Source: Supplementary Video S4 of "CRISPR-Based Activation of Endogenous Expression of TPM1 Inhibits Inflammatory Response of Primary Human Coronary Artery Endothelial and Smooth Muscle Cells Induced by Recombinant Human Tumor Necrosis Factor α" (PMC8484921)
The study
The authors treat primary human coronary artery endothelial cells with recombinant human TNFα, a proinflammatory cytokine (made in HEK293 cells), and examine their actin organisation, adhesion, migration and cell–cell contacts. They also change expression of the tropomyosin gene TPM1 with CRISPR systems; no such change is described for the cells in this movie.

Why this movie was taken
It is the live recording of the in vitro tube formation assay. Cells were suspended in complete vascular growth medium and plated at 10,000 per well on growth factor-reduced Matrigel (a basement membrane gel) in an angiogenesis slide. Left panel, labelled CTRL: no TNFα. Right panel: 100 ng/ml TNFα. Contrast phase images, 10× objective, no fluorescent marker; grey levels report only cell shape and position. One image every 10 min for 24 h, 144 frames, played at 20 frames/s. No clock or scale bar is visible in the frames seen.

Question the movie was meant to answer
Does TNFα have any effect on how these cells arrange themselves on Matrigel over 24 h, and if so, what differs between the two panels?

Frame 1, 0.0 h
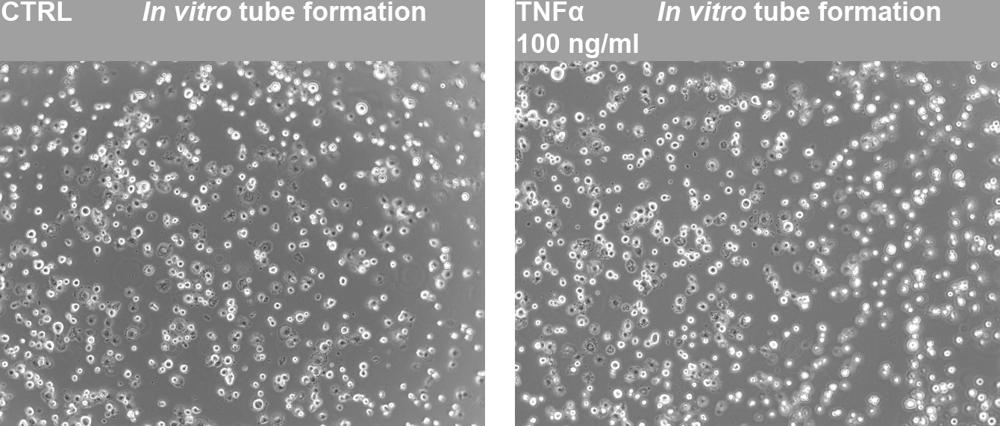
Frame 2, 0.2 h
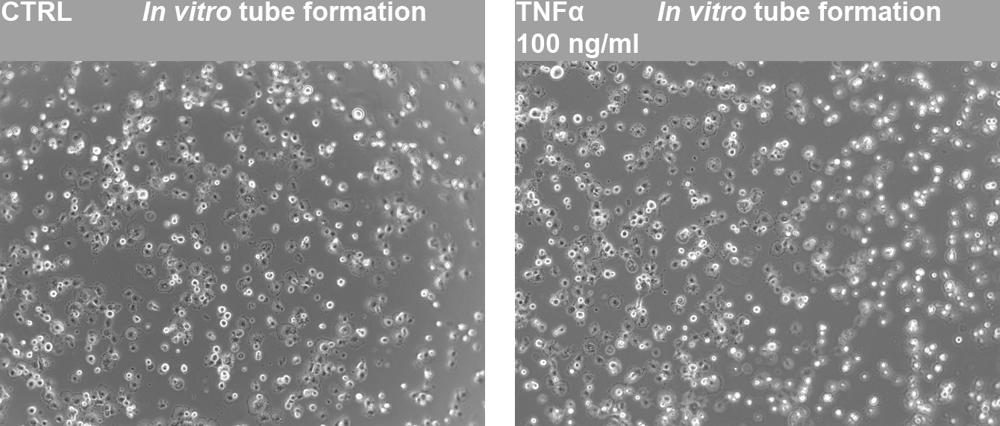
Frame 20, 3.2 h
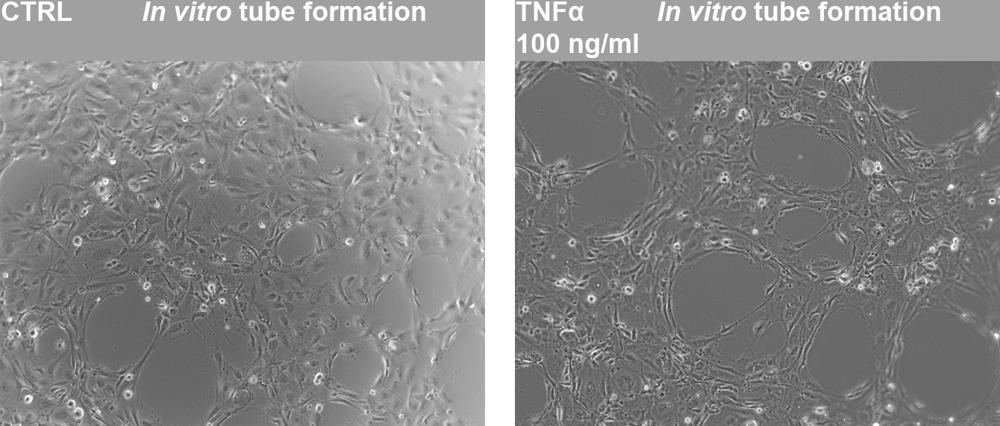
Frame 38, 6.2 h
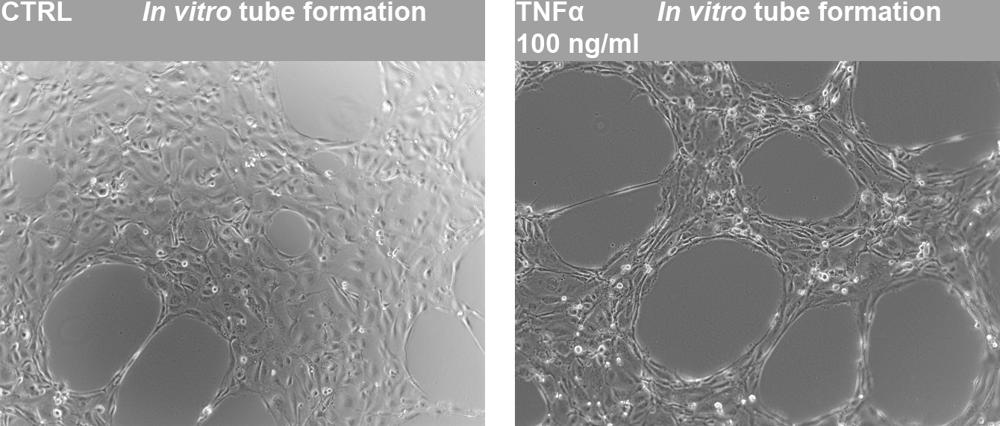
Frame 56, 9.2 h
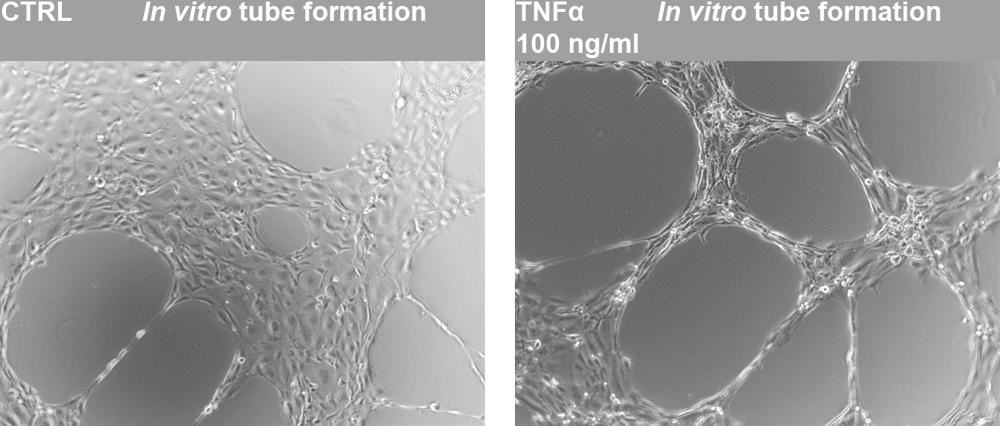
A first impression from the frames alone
Control cells open a first network, refill much of it as a flat sheet, then open a second one; TNFα-treated cells largely skip the refilling. Seen: at 1.3-2.0 h the control has cell-free meshes with cords between them, including at its far side. By 2.7-4.0 h flattened cells cover many of these openings, and large meshes expand there only later. TNFα-treated meshes that are open at 2 h mostly keep widening, although the smallest ones close. The earlier notes measure a lag of about 3.3-4 h that stays nearly constant afterwards. Inference: the condition difference may lie in one early decision, spread back over the gel or hold the rim under tension, and not in the later speed of condensation. TNFα could suppress re-spreading through Rho-ROCK tension or altered integrin grip. A thinner gel or local density in the control could do the same. Difference at 2-3 h is early for a purely transcriptional effect unless the cells were exposed beforehand, and the background does not say.

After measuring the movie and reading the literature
Early gaps partly refill before endothelial networks open
In this one movie, endothelial cells on Matrigel open many gaps within about 1.5 hours and then spread back over some of them while others widen into the final network; this happens with and without TNFα (6 of 12 and 2 of 9 larger gaps filled), and one well per condition cannot show whether TNFα changes it.

No replicate well, gel or liquid height, timed TNFα addition or inhibitor is available, so the cause of any difference between the panels is untested. The one test possible here, whether larger early gaps close more often in the control, is weak. Of gaps of at least 1200 px at frame 10, 6 of 12 in the control and 2 of 9 with TNFα fill in by eye; the tracker gives 6/12 and 1/9 (p=0.16). Only 3 of 72 settings give p below 0.05, and at the loosest threshold the difference largely disappears.

The refilling itself is seen. In the control, gaps that are empty at frames 9-10 hold spread cells by frames 19-30, and their early texture matches that of gaps that stay open. Control open area falls from 0.14-0.22 to 0.12-0.16 by about 4-5 h. The loss lies in the upper and right parts of the field, not the lower part. 

Two parts of the claim fail. There is no second network: the three largest control meshes at frame 45 trace back to gaps already open at frame 10. And TNFα cells do not skip refilling: about half of their early open pixels are covered by frame 25, against about 70% in the control, while new opening is about twice the control's. By eye more larger gaps survive or grow with TNFα (7/9 vs 3/12). The control trails by about 3-4 h.

The simplest reading is the known coarsening of these networks, in which smaller lacunae close and the mean area rises (PMC12074657). Only the earlier timing is left as new. What delays this control cannot be assigned to TNFα. The wells differ optically: strong shading is present in the control in the first hours and appears in the TNFα panel only after about 5-6 h. I infer, without a test, a difference in gel or medium surface. Cell counts at frame 1 are close, 407 and 443.

The tension or grip mechanism has no direct test. In the single wound movie the TNFα gap closes faster, as the paper reports for that assay, which argues against a general block of re-spreading, though Matrigel may differ. The source paper counts more tubes with TNFα, most clearly at 3 h, which keeps an early effect possible. Against it, the paper's fixed control well at 6 h is already an open net, and a later study with the same cell type and dose saw no tube difference at 6 h (PMC13164287). Fig. 7C has no untreated well. The paper does not report refilling or gap fate in what I read.

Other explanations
1) TNFα suppresses re-spreading through Rho-ROCK tension or altered integrin grip (0.1). For: fewer larger gaps filled (2/9 vs 6/12), not robust to settings; more tubes at 3 h in the paper. Against: TNFα gaps also fill; on plastic TNFα closes wounds faster and adherent number is slightly higher at 1-4 h. Mechanism untested. 
2) TNFα speeds opening rather than blocking coverage (0.25). For: new opening 19-21% vs 8-11% by frame 25; 7/9 vs 3/12 larger gaps survive or grow; elongated, aligned cells around meshes. Against: one well each; no effect at 6 h in PMC13164287. 
3) Seeding density or local placement (0.1). Counts differ by 9%, with more in TNFα; the count depends on focus. 
4) Detection artefact from control shading or TNFα defocus on the right in the first 3 h (0.05 for the existence of refilling, rejected by crops). It does affect gap counts: the between-panel contrast changes with threshold. 
5) 'Too early for TNFα': TNFα is in the plating medium, so exposure starts at plating; an effect at 2-3 h is possible (established knowledge) but not shown.

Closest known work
Nearest: PMC12074657 (opened at passages): 24 h phase-contrast time-lapse of HMEC-1 on growth factor-reduced Matrigel in ibidi angiogenesis slides, 10,000 cells per well as the Methods default. Lacuna number falls and mean area rises because lacunae merge and smaller ones close; the authors advise care with samples under 6 h after seeding. Same: some gaps close while others grow. Left as new: only the timing, with net loss starting at about 1.5-2 h here vs about 7 h there, in one control well of coronary cells. 
PMC13164287 (opened at passages): pHCAECs, same slide and gel type, TNFα 100 ng/ml, no tube-number difference at 6 h; no early gap tracking reported in the passages read. 
PMC9600603, PMC4263020, PMC7411154: search hits only, not opened. Parsa et al. 2011: searched for, not found, known only through PMC12074657.

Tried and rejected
My earlier 8/12 vs 1/9 closure count: withdrawn after checking every gap and 72 settings. Thin cells hidden in control gaps: rejected. Duplicate frames: none. 'Second network': rejected. Refilling in the lower control field: rejected. Seeding difference as the main cause: unlikely. Drift: about 1 px per frame in different directions in the two panels, corrected only as a whole-field shift. Tracker limits: mergers can be scored as closure (TNFα site T4) and real closure missed through merging (TNFα 1938 px gap).

